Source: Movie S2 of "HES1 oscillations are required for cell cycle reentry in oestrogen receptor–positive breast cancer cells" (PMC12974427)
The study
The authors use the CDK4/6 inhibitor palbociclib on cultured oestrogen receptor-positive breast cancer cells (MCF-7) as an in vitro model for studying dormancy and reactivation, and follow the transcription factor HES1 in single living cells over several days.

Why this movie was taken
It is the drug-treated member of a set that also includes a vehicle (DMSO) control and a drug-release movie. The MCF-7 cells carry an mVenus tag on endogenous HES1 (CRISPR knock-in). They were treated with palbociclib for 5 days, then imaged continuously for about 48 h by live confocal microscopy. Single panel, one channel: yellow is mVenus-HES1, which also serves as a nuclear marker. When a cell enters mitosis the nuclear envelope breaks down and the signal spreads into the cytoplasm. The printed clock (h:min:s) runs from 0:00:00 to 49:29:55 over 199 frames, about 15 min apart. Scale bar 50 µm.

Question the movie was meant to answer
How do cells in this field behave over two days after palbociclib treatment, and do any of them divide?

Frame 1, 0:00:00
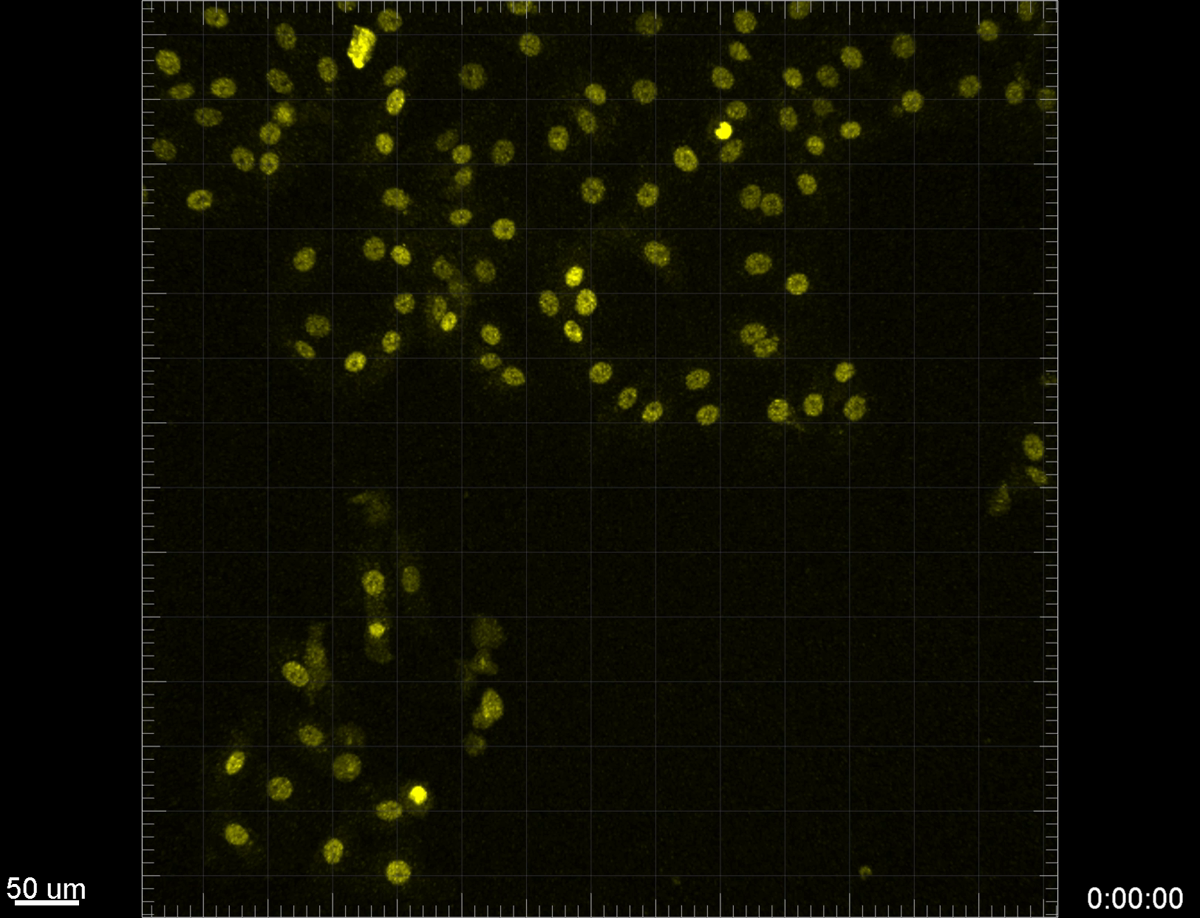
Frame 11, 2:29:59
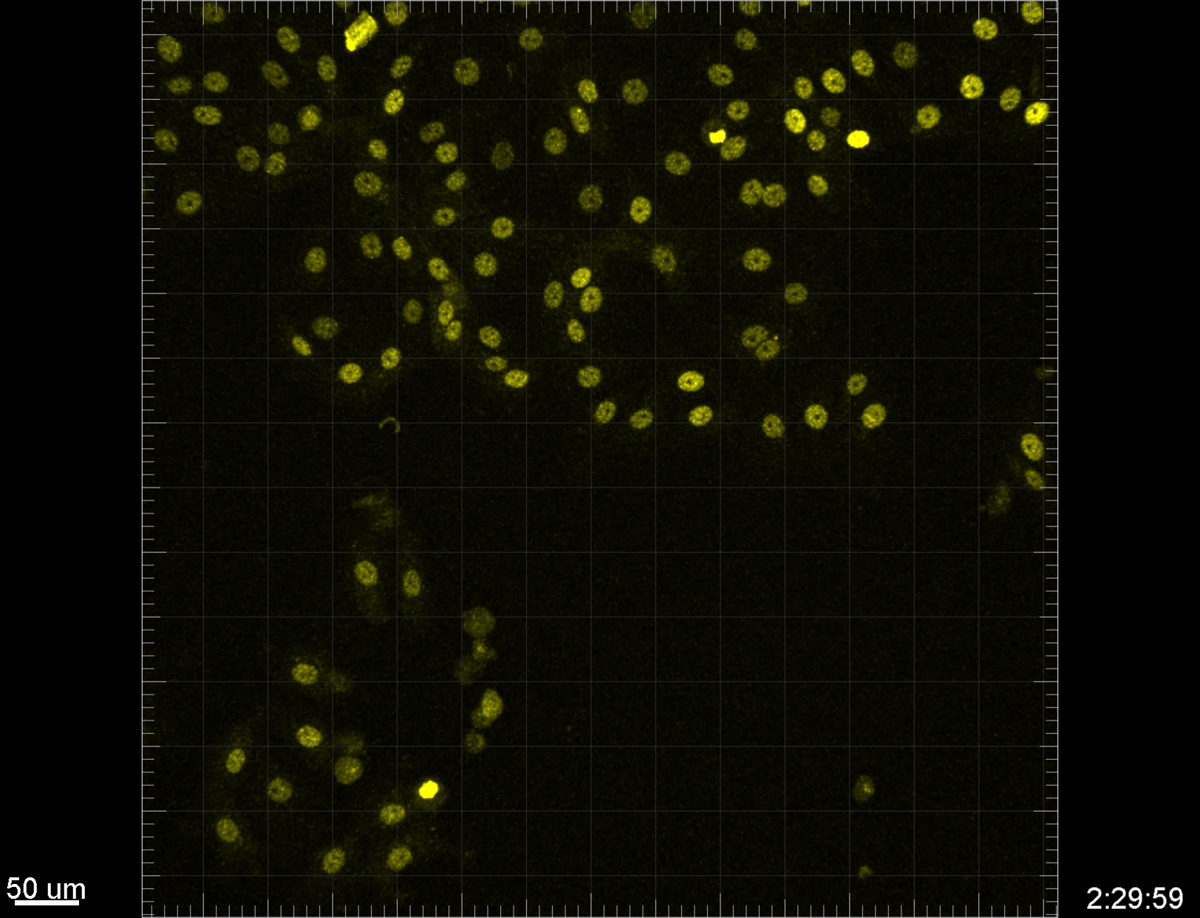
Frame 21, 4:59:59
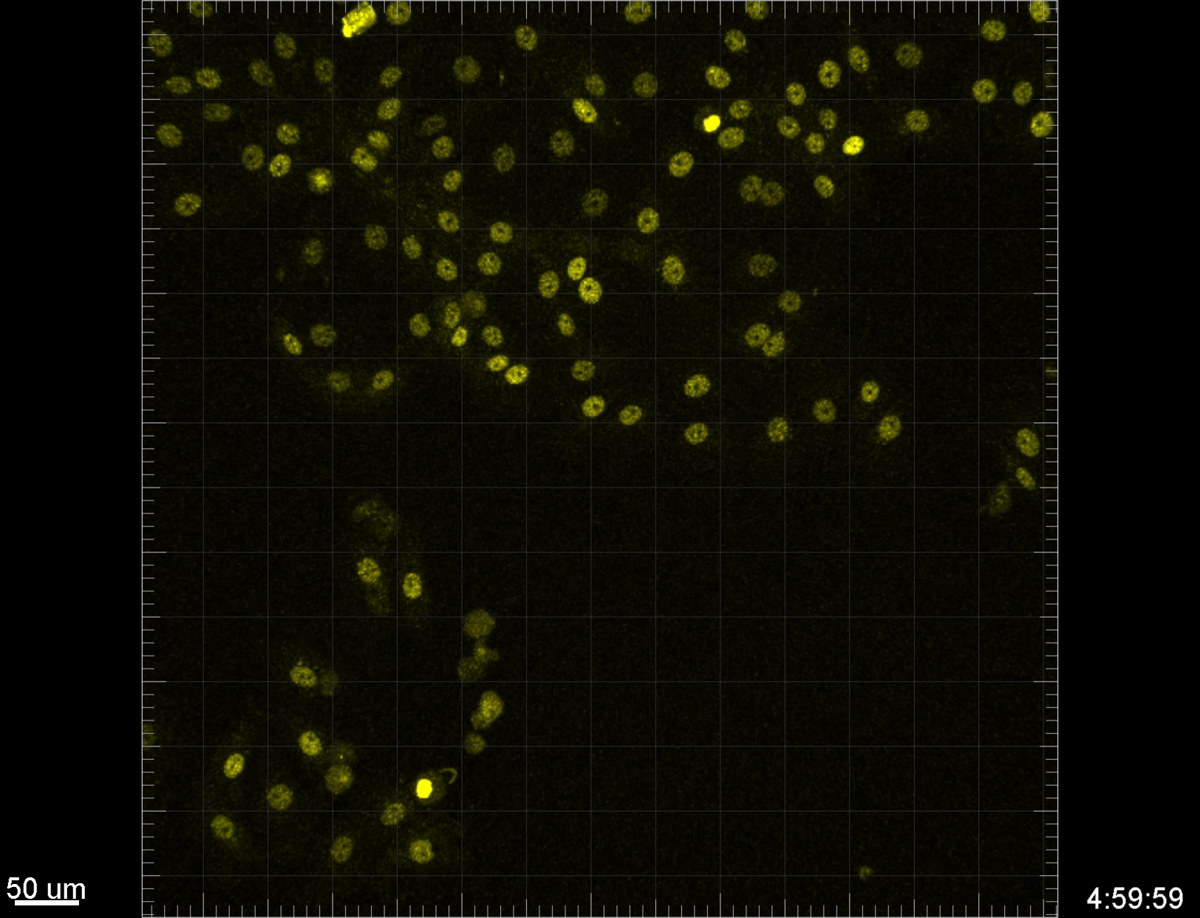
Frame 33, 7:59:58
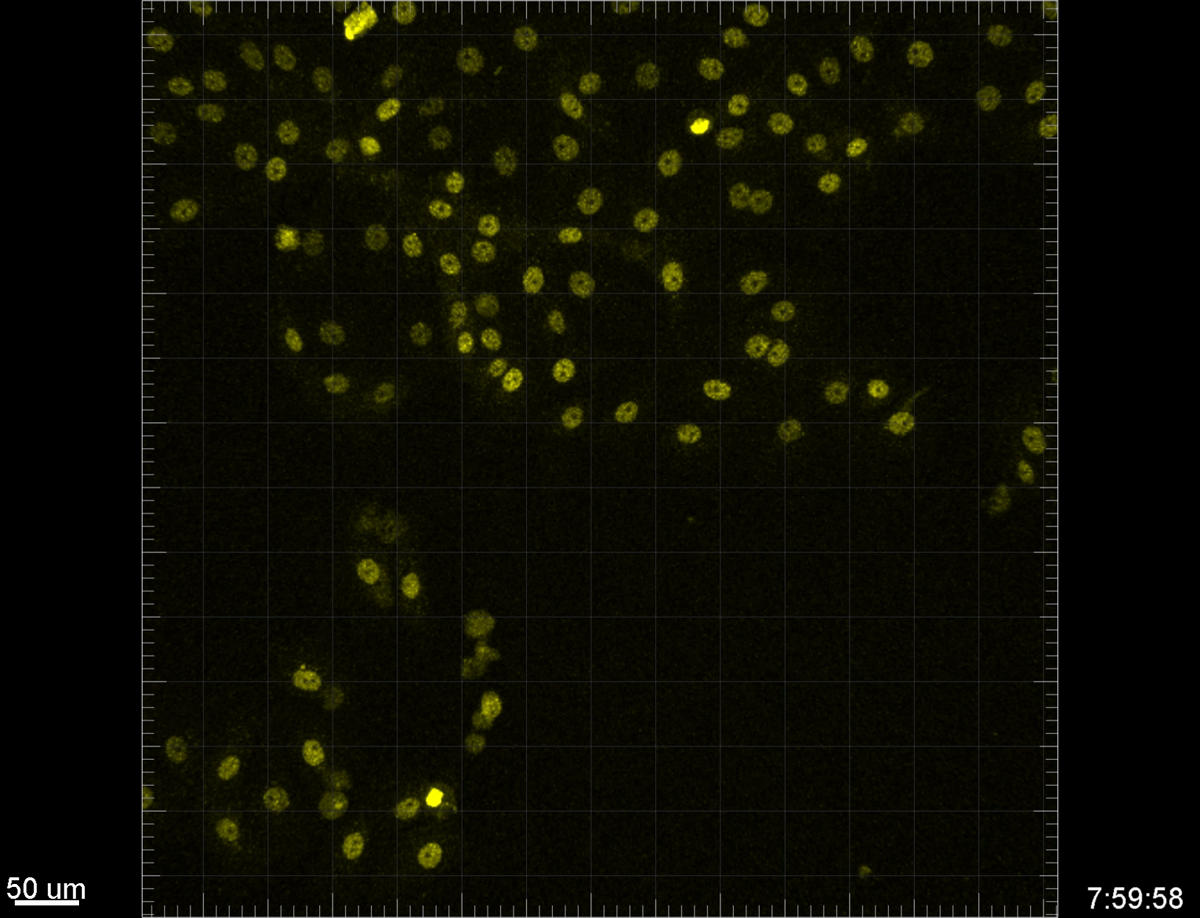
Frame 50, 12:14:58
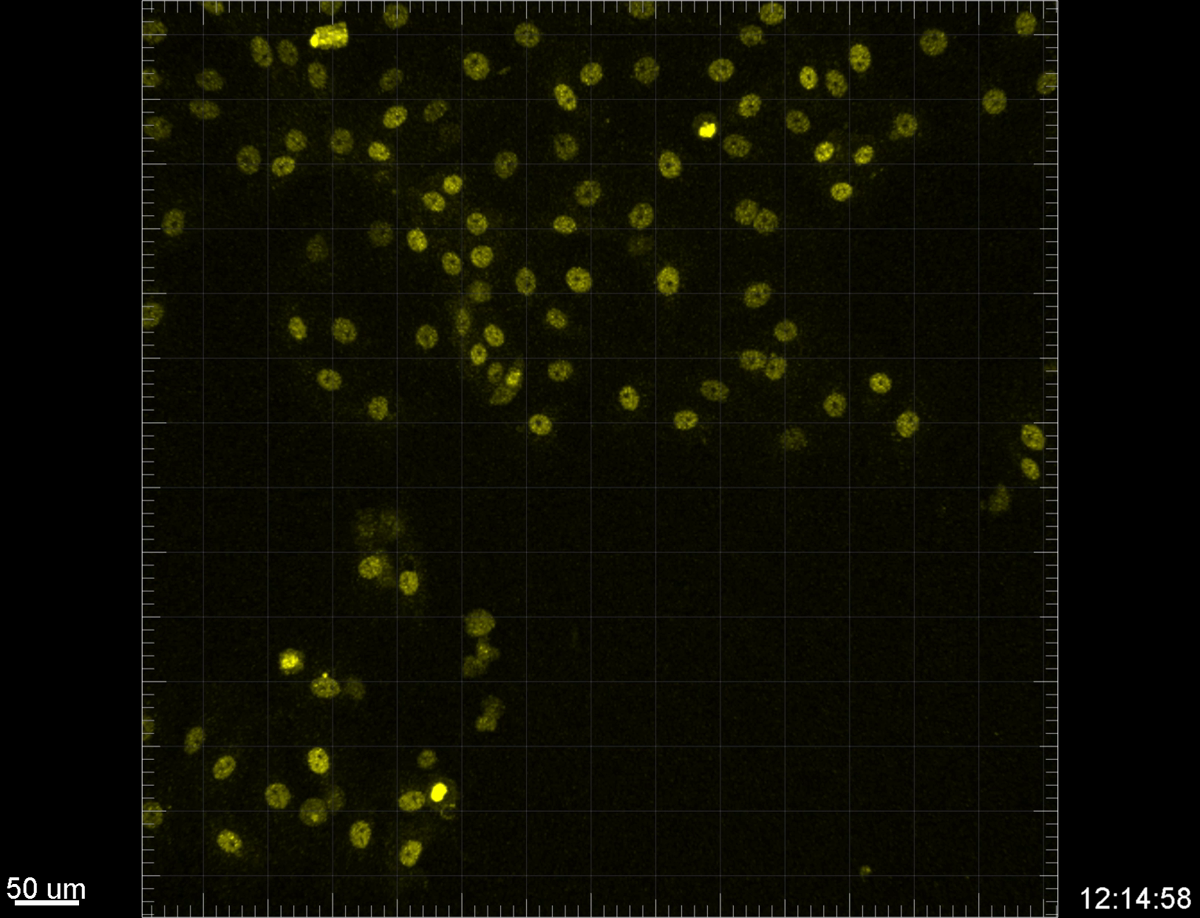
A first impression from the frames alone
Nuclei enlarge and their dark patches consolidate under drug. The close-ups show speckled nuclei early and larger nuclei with one or a few strong dark holes late. Measurements in the summary give median area of about 230 rising to 290 square micrometres and the darkest patch falling from about 0.83 to 0.56 of nuclear signal, with little change in vehicle. Growth without division is known for CDK4/6 inhibition, but nucleolar merging over two days in live cells would be a distinct, readable marker of deepening arrest. Flattening as the sheet spreads could produce both effects.

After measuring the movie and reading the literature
Arrested nuclei spread and their holes darken
In 63 breast cancer nuclei followed for two days in palbociclib, most spread by about a fifth in area and nearly all showed a darker, wider main hole (probably the nucleolus), but holes were not shown to merge and flattening of the nucleus in a projected image could cause part of the darkening.

What cannot be tested comes first: the movies are maximum projections, so nuclear height is unknown; there is no nucleolar marker; and there is only one drug movie.

Within that field the change is real. Of 63 nuclei followed from start to end, 57 spread (238 to 277 µm2) and 62 became darker at their darkest part (0.68 to 0.54 of the nuclear median); 60 had more hole area. Brightness and edge sharpness stayed level.

Merging is not shown. Hole counts rise, but simulation taught me that flattening inflates counts, so that rise is no evidence against merging. A size-weighted number is more useful. It starts at 1.63, when several equal small holes would give 2.2 to 2.8, and ends at 1.56; 38 of 62 cells go down and 24 up. The average nucleus thus began with one dominant hole, and fusion of a minor one into it remains possible. A simulated nucleus that flattens while its holes widen by 12% resembles the late data best; flattening alone makes holes too small, and growth in volume without larger holes does not darken them. I therefore infer spreading plus some true widening of the nucleolus-like hole.

Is it a drug effect? The DMSO population shows no drift. In the release movie, nuclei darken before division, are reset by it, and darken again in 85 of 95 daughters. Time without mitosis therefore matters. But these cells had earlier been treated, their holes reach 5.9 µm2 rather than 13.2, and never-treated DMSO daughters change only slightly. At equal area, late drug nuclei remain darker than either comparison. Ageing after division alone is not enough, and a contribution of the drug is open. Nothing here links hole darkness to depth of arrest.

Flattening is also not the whole account: area change predicts little of the darkening, and 12 cells with under 10% area change still darken. About half of the population drop comes within 4.5 h, with a brightness transient, which suggests handling at the start.

The paper does not report nuclear size or nucleoli in the text, Figs 1, 4, 5 or SI Figs S2 and S4 that I examined. Growth of arrested MCF7 cells under palbociclib is published; fewer, larger nucleoli are known in senescence, while irradiated MCF-7 cells do the opposite. This is a modest, per-cell addition to a known growth effect. The original z-stacks would decide it.

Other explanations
1. Nucleolar merging as a marker of deepening arrest: about 12%. For: single-hole look of many strips; 38/62 cells lean to fewer effective holes; fusing one large plus one small hole with flattening gives 1.44, not far from 1.56, with p2 0.52 and hole area 10.6. Against: no significant fall; many-small start does not fit; observed count 1.75 is above the fused case (1.40); p2 is 0.64 soon after release from a 3-day arrest, against 0.74 in this 5-day movie (different scale and rendering, weak). 
2. Flattening and projection alone: about 20%. In a check, of 5 geometries starting near the observed darkness (0.59-0.66), 2 reach 0.48 or below and only 1 also gives the observed hole area; in a check hole area is too small. Weak coupling to area. Not excluded, height unknown. 
3. Interphase ageing alone, no drug part: about 8%, for the reasons given under AGAINST. 
4. Medium-change or imaging-start transient: a likely part of the first 4 h (brightness 89 to 104 to about 80; paper notes a HES1 response to medium change). Cannot explain the drift from 18 h. 
5. Focus, bleaching, saturation: under 5%. 
6. Loss of small nuclei: rejected as sole cause by pairing; 63 followed cells may still be a selected set.

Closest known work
Nearest opened: PMC10912267 (passages): CDK4/6-inhibited lines including MCF7 arrest in G1 but keep growing, with cell size, protein and RNA scaling over 4 days. Same: line, drug, growth without division. Left as new: per-nucleus spreading and hole widening on days 5-7 in live cells. 
PMC12748510 (opened passages): senescent cells have fewer, larger nucleoli, with coalescence proposed. Differs: oncogene- and therapy-induced senescence; palbociclib not seen in the passages read. 
PMC12678568 (opened passages): irradiated senescent MCF-7 cells gain nucleoli (4.2 to 6.2), opposite to merging. Differs: DNA damage, fixed cells. 
PMC6879204 (abstract only): nucleoli in living human cells coalesce like droplets. 
PMC8922273 (abstract only): prolonged CDK4/6 inhibition causes long-term withdrawal; no nucleolar measure in the abstract.

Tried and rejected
Raw hole counts as a test of merging: rejected after simulation showed flattening inflates them. Area matching: does not remove the darkening. Local spreading as direct driver of darkening: rho 0.01 (p=0.93), although it relates to area; 8 cells with no spacing increase darkened by 0.115 with no area gain. DMSO as a like-for-like population control: it divides and crowds (190 to 504 measured nuclei). My earlier statement that the trend does not need the drug was too wide: release cells were previously treated and daughters reach less than half the hole area. Release values are not compared strictly, since its grid was assumed to be 50 µm. Births were found automatically, with ten strips per movie pictured; some are wrong.

